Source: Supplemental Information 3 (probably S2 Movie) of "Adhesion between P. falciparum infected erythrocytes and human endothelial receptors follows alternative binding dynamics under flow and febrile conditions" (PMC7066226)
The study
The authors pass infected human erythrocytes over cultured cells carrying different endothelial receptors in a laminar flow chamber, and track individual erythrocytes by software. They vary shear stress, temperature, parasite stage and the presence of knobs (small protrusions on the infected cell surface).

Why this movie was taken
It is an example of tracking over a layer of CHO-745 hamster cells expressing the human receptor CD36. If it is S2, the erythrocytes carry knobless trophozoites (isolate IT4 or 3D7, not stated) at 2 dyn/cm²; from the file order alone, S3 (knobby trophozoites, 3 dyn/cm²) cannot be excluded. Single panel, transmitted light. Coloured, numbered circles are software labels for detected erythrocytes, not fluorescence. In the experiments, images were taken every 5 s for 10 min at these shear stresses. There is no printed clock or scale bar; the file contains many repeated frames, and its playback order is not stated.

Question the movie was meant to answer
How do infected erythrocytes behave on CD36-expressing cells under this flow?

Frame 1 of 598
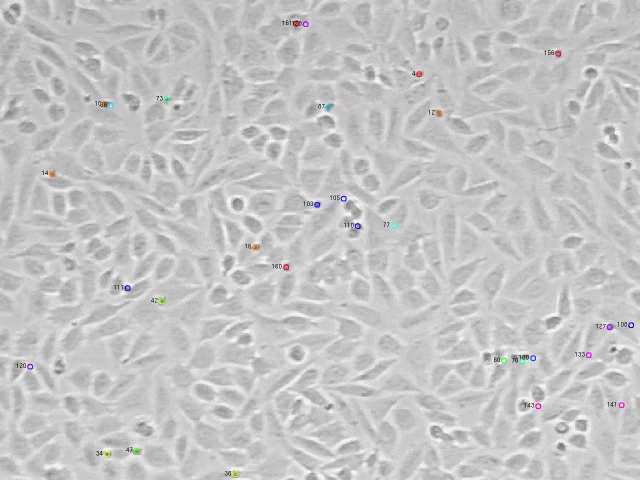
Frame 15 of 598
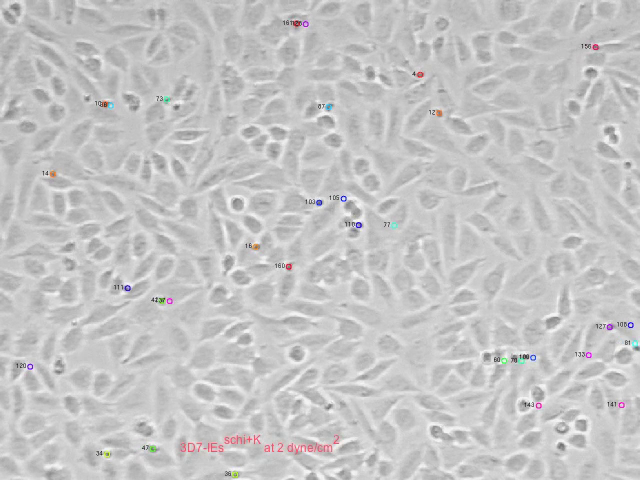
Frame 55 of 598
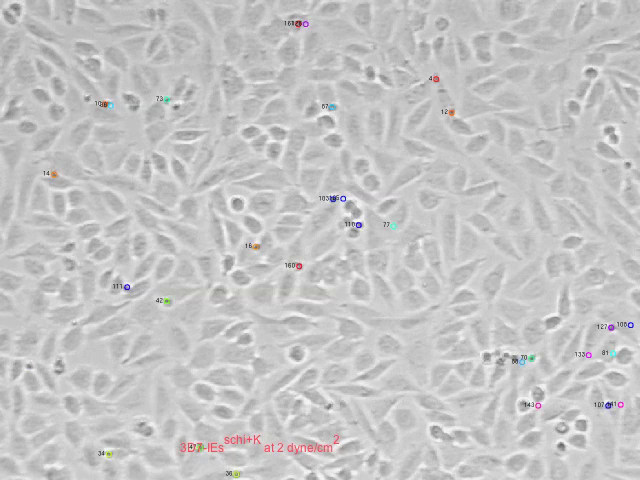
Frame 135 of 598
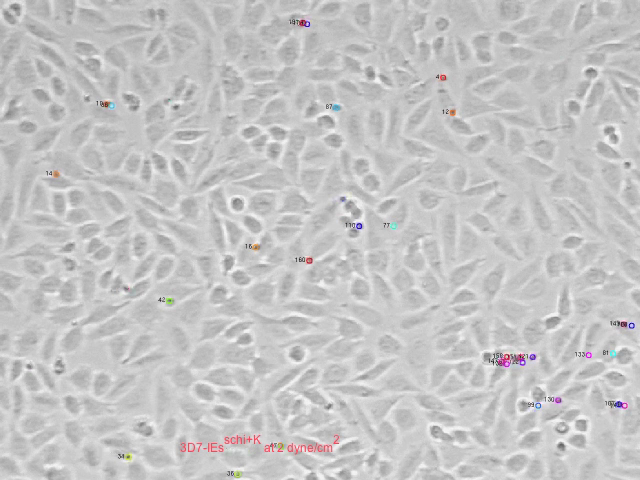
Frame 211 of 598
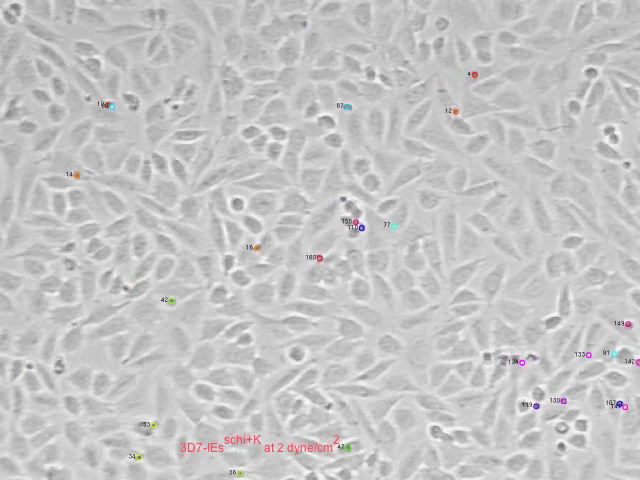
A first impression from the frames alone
Each creeping erythrocyte seems to keep its own characteristic speed across many different CHO cells. Seen: averaged over long stretches, 47 advances at a fairly constant moderate pace across most of the field. The body followed as 67, 80 and 3 is much faster and also fairly constant. Cell 34, which starts beside 47, stays slow. Each fast cell passes over many separate CHO cells. Inference: if local CD36 or CHO shape set the pace, long-run speed should change from one CHO cell to the next. Persistence points instead to a property of the erythrocyte, such as PfEMP1 amount or variant, knob density, parasite age or cell stiffness. Cell 74 is a partial exception, because it arrests and later runs fast. Identity across relabelling is a weak point.

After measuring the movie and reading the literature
Infected cells stay in fast or slow class
In one movie, 24 of 26 malaria-infected red cells stayed either fast or slow in both halves of their path over CD36-bearing cells, and in 6 of 7 pairs crossing nearly the same spot the speeds differed more than twofold; but cells did not keep a finer personal speed, and the cause is untested.

Three things limit the claim. Cells do not keep a personal speed: among fast or slow cells taken separately, speed in the first half of the path barely predicts the second (rho 0.23, n 12; 0.29, n 14). The pattern is not cleanly repeated in two other CD36 movies. And no measurement here identifies the cause; staining of PfEMP1 or a uniform CD36 surface would be needed.

What is seen is a coarser effect. The movie's own label reads 3D7 knobby schizonts at 2 dyn/cm2. I followed the software circles and checked the bodies beneath them where labels changed. Cell 47 keeps one label for 500 px; the body 67/80/3 enters as 75; 74 continues as 49. Per stretch they advance at 3.06, 9.29 and 7.33 px per step, while 34, 33 and 4 stay below 1. Of 26 cells that travelled at least 40 px, 11 were fast in both halves, 13 slow in both and 2 mixed, with a cut chosen after seeing the data; overall rho 0.79. Even so, 7 of 26 changed speed more than twofold, slow cells stall and burst, and without 47 the other rollers cannot be told apart.

Could the carpet set the pace? I simulated worlds in which only place matters, on the real paths. Patches about one hamster cell wide never gave the observed persistence (0 of 200). Broader patches did, in 14-41% of runs, so persistence alone is not decisive. The same-spot pairs are: 6 of 7 differ more than twofold and 4 of 7 more than fivefold, with correlation -0.22, lower than nearly all place-only runs. Seven pairs, offset by up to 12 px, are few. Place still has some effect: 74 nearly stopped beside creeping cell 14.

In knobless trophozoites at 2 dyn/cm2, rho is 0.64, but 9 of 30 cells change class and same-spot correlation is 0.48. In knobby trophozoites at 3 dyn/cm2, rho is 0.59 and only two cells are fast; earlier, same-cell correlation (0.13) did not exceed same-place (0.20).

The best account is that the erythrocyte's current adhesive state separates rollers from creepers. Whether this is a trait or a self-maintaining contact state, as in bistable models, is untested. The source plots spread and proposes stronger or weaker PfEMP1 bonds; shape and knob density are known influences. What remains new is modest: within-track persistence of class, with same-spot pairs.

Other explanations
1. Self-maintaining contact state, not a fixed trait (about 0.25, inside or alongside the best account): settled cells stay bonded and slow, rolling cells keep rolling. For: bursts and stalls; a published bistable velocity model (PMC3665641). Against: only 2 of 26 cells mixed; cannot be separated from a trait here.
2. Place sets pace (about 0.15 as main cause; some local effect likely). For: broad patches can mimic the persistence; 74 nearly stopped at x about 80 beside creeping cell 14, up to 7 steps; same-place r 0.48 in MOESM1. Against: 6 of 7 same-spot pairs differ >2-fold in this movie; the same-place r is below nearly all place-only simulations in all three movies.
3. Tracker or selection artefact (about 0.05): label swaps, clumps, minimum travel filter, automatic joining that favours steady speeds. Against: bodies visible between labels; 47 keeps one label; persistence was present before joining.
4. Global flow change (below 0.05): fast and slow cells coexist in the same frames.

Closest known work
Nearest opened: PMC7066226 (source; opened): per-cell mean velocities, smooth schizont rolling, and suggested PfEMP1 bond strength. Left as new: persistence of a speed class within a track, and same-spot pairs.
PMC6269544 (opened, passages): single-cell velocity tracks and simulations on endothelial cells; shape, knob density and membrane bending govern motion. Same: erythrocyte properties set speed. Differs: compares HbAA/HbAS and stages; in passages read, no persistence of one cell's speed over different substrate cells.
PMC3665641 (opened, one passage): bistable shear-velocity relation with hysteresis, supports rival 1.
PMC5663538 (abstract only): persistence of rolling on selectins, meaning continued rolling rather than constant speed. PMC6538777 (title and opening only): line-to-line binding heterogeneity.
Antia and colleagues, cited by the source, was searched for and not found, so an earlier report there is not excluded.

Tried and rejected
Raw-window ICC 0.87 not used: slow cells dominate and track 47 stopped at f127; retracked in a check. Unjoined tracks counted some bodies twice; joined in a check, rho 0.87 -> 0.79 here, 0.72 -> 0.64 and 0.42 -> 0.59 elsewhere. Variance shuffling ignores spatial correlation; replaced as main test by place-only simulations. Same-place r changed with method in MOESM1 (0.09 to 0.48), so it is unstable with so few pairs. Fixed personal speed: rejected by within-class rho. Playback direction unresolved: IDs are numbered from the last file frame, but labels increase through MOESM2; reversal would change only the order for 74. No um/min claimed: about 200 steps do not match 5 s over 10 min. Partition on uniform purified CD36 and PfEMP1 staining cannot be run from the movie.

